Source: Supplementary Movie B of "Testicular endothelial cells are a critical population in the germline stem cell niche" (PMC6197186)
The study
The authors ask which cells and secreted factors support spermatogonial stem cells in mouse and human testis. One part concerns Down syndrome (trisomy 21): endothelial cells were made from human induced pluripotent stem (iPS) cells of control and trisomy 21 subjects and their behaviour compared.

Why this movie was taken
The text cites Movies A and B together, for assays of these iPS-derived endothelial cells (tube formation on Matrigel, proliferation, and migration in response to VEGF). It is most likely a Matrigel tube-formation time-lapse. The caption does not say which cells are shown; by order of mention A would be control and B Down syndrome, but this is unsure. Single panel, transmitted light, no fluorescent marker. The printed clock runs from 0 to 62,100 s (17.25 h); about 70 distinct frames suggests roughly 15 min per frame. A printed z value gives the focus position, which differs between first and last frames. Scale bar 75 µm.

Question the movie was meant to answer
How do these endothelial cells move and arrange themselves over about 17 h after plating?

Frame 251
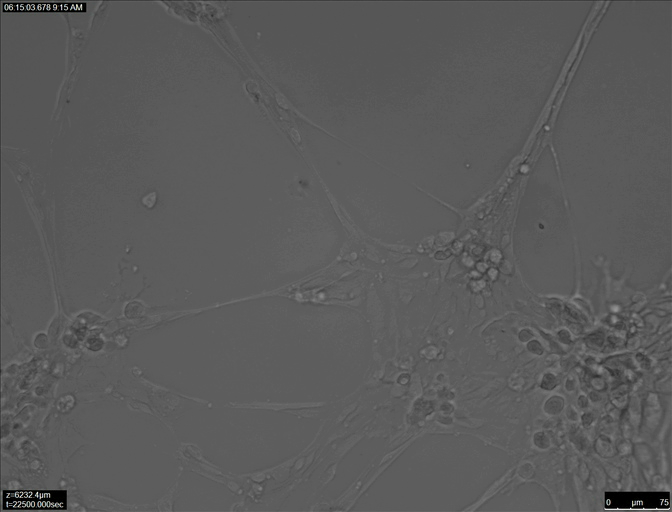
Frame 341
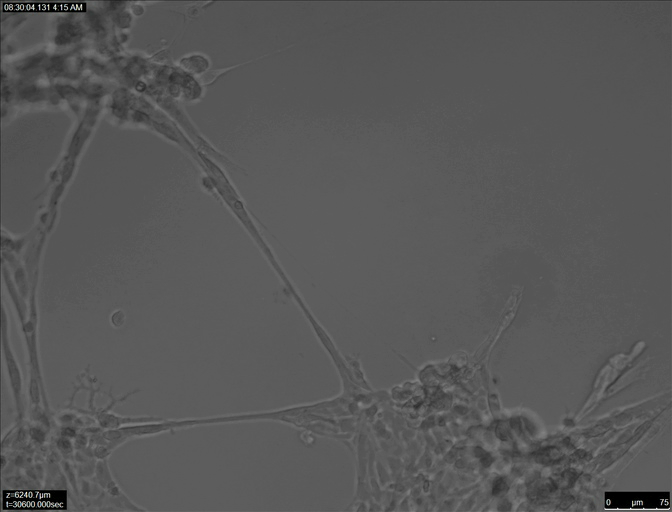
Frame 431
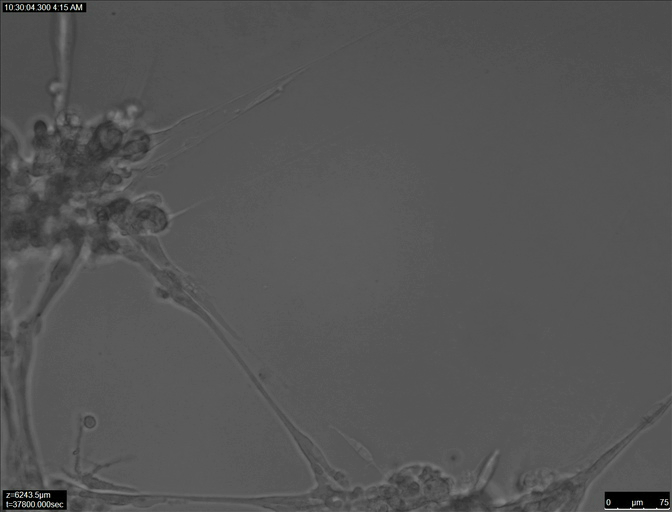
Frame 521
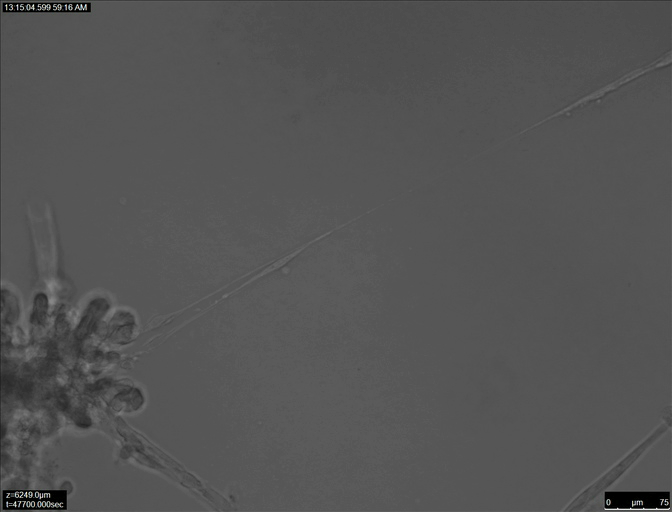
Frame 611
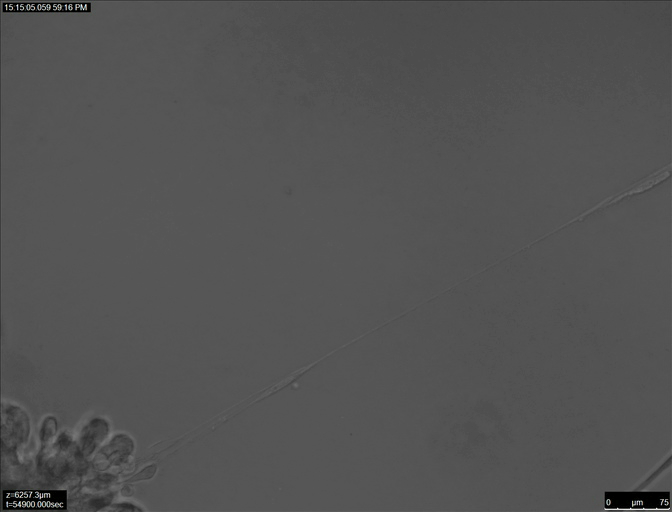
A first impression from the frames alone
A branched process and an isolated round body converge until they touch. Seen: at about 7.75-8.5 h the body lies well beyond the tip of the tree-like process. The gap shrinks through 9.25 and 9.75 h and is nearly closed by 10 h. From 10.5 h the body sits at or beside the tip of the upright branch, and it is still there at 11 h. From 8.5 to 10 h the printed focus value does not change, so refocusing does not explain the approach. The upright branch persists while side branches become fewer or leave view. The notes describe the tree but not this meeting. Inference: the cell may probe toward, capture or pull in an isolated cell through the gel, or both may be carried together as the gel between the nodes is compressed. An overlap at different depths is also possible.

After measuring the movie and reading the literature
Shrinking gel carries a lone cell past a branch
In one recording of blood-vessel cells on a soft gel, a lone round body and a branched cell process come together mostly because the space between body and process base shrinks, probably as the gel is squeezed; the process hardly lengthens, the body slides past its tip, and nothing shows a capture.

Two tests are missing. Without gel beads the strain at the body cannot be measured, and without a z-stack contact cannot be shown. What follows concerns 1 event in 1 movie, of control iPS-derived endothelial cells (supplement).

Above the left node of a horizontal bridge a cell extends a tree-like process into cell-free gel; a lone body, first angular and later round, lies beyond it. The approach is real: body-to-tip distance falls from 57 to 7 px between 7.5 and 10 h (1.17 um/px), largely at one focus setting. The process gains only about 8 px. Body-to-root distance falls from 103 to 63 px, about four fifths of the closure. So the tip does not grow out to meet the body; the space between them shrinks.

Squeezing of the gel is the likeliest reason, about 70%. The upper node comes down faster than the bridge, and body speed lies between the two in 9 of 10 steps. One speck near the process predicts the body-root distance exactly at 10 h, but that is where its error changes sign: 5 of 12 predictions are within 5 px and 10 of 12 within 8. A second free object, with no process near it, also travels with the network and crosses the diagonal cable in projection.

Some measurements go against pure carriage. The body outruns an affine estimate from its surroundings in 12 of 14 steps, by 4.3-4.5 px per step just before the meeting. A local pull, the body's own motion or uneven squeezing could supply this. Earlier, from 4 to 7.25 h, the body-speck gap grew while two specks closed on each other, so strain was uneven. Endothelial protrusions do pull matrix toward their base in 3D sprouts (PMC6946139), so a pull is plausible but untested here.

The meeting is not a lasting capture at the tip. The body moves down beside the shaft and the gap to the tip reopens to 19 px. After 431 the tip blurs at unchanged focus while the body stays sharper, suggesting different depths, but at 10-10.25 h both look sharp and brief contact is possible. The body then slows from 12 to 7 px per step, as contact or compacted gel would do.

Movie A shows no such event (0 of 1), but hardly contracts at late times. The source passages read do not report it, nor does Fig. 5; Supplementary Figure 9 was unavailable. Network formation by contraction of a cell-Matrigel composite is known (PMC6834294). This is a small case of that kind; probing and capture are not supported.

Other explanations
1. Process grows out and finds the body: about 5% as main cause. For: it lengthened between 4 and 7.5 h. Against: only about 8 of the 50 px closed from 7.5 to 10 h is tip advance.
2. Process grips the body or its gel and pulls it in: about 15% as a contributor. For: excess of 4.3-4.5 px per step at 381-421; slowing on reaching the shaft; specks nearest the process closed up early. Against: most closure precedes visible contact; no thread is seen; the process does not shorten; the body passes the tip.
3. Body moves by itself: about 10%. For: the same excess in 12 of 14 steps; angular or teardrop shape earlier. Against: no protrusions seen once round.
4. Projection overlap at different depths: compatible with the preferred explanation, about 50% for the 'contact'. For: the tip blurs at fixed focus after 431 while the body stays sharper; another object crosses a cable in projection. Against: at 411-421 both look sharp (the tip value may include the body's edge); the fine-to-coarse ratio does not separate them cleanly (441: tip 0.84, body 0.65); the single z-pair, 2.8 um and 0.15 s apart, is inconclusive.
5. Stage drift or refocusing: rejected for the relative approach, because distances between objects change at fixed printed focus.

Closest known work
PMC6834294 (passages opened), nearest: Matrigel patterning reflects multicellular contractility. Same: endothelial and other cells condense a cell-Matrigel composite into a network around expanding cell-free holes, modelled with plastic creep of the gel. Differs: HMVEC-C, 3T3, A431 and HT29 cells; the passages read describe no meeting of a branched process and a lone body. Left as new: only this single encounter.
PMC6946139 (passages opened): SPIM displacement imaging of endothelial sprouts; sprout protrusions generally pull matrix toward the sprout base, and displacement correlates with protrusion dynamics. This makes a local pull plausible, so it supports rival 2 in principle. Differs: 3D invasion, displacements of 1-6 um, no lone body in the passages read.
PMC11711618 (abstract opening only): endothelial filopodia and 3D traction microscopy.
Searches for capture or reeling-in by endothelial processes gave no match in the titles and openings returned.

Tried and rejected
Whole-frame spot detection returned mainly cables and nodes and was not used. Centroid tracking of the body agreed with eye-read positions within a few px; template matching gave the step sizes. High-pass images of the void gave no tracer beside the body. The second-object tracker was off target at 161-191 (marker beside the speck) and is used only from 201. Sharpness as a depth measure does not settle contact. A uniform-compression account of the whole movie is rejected: it fails from 4 to 7.25 h and after 10.25 h.

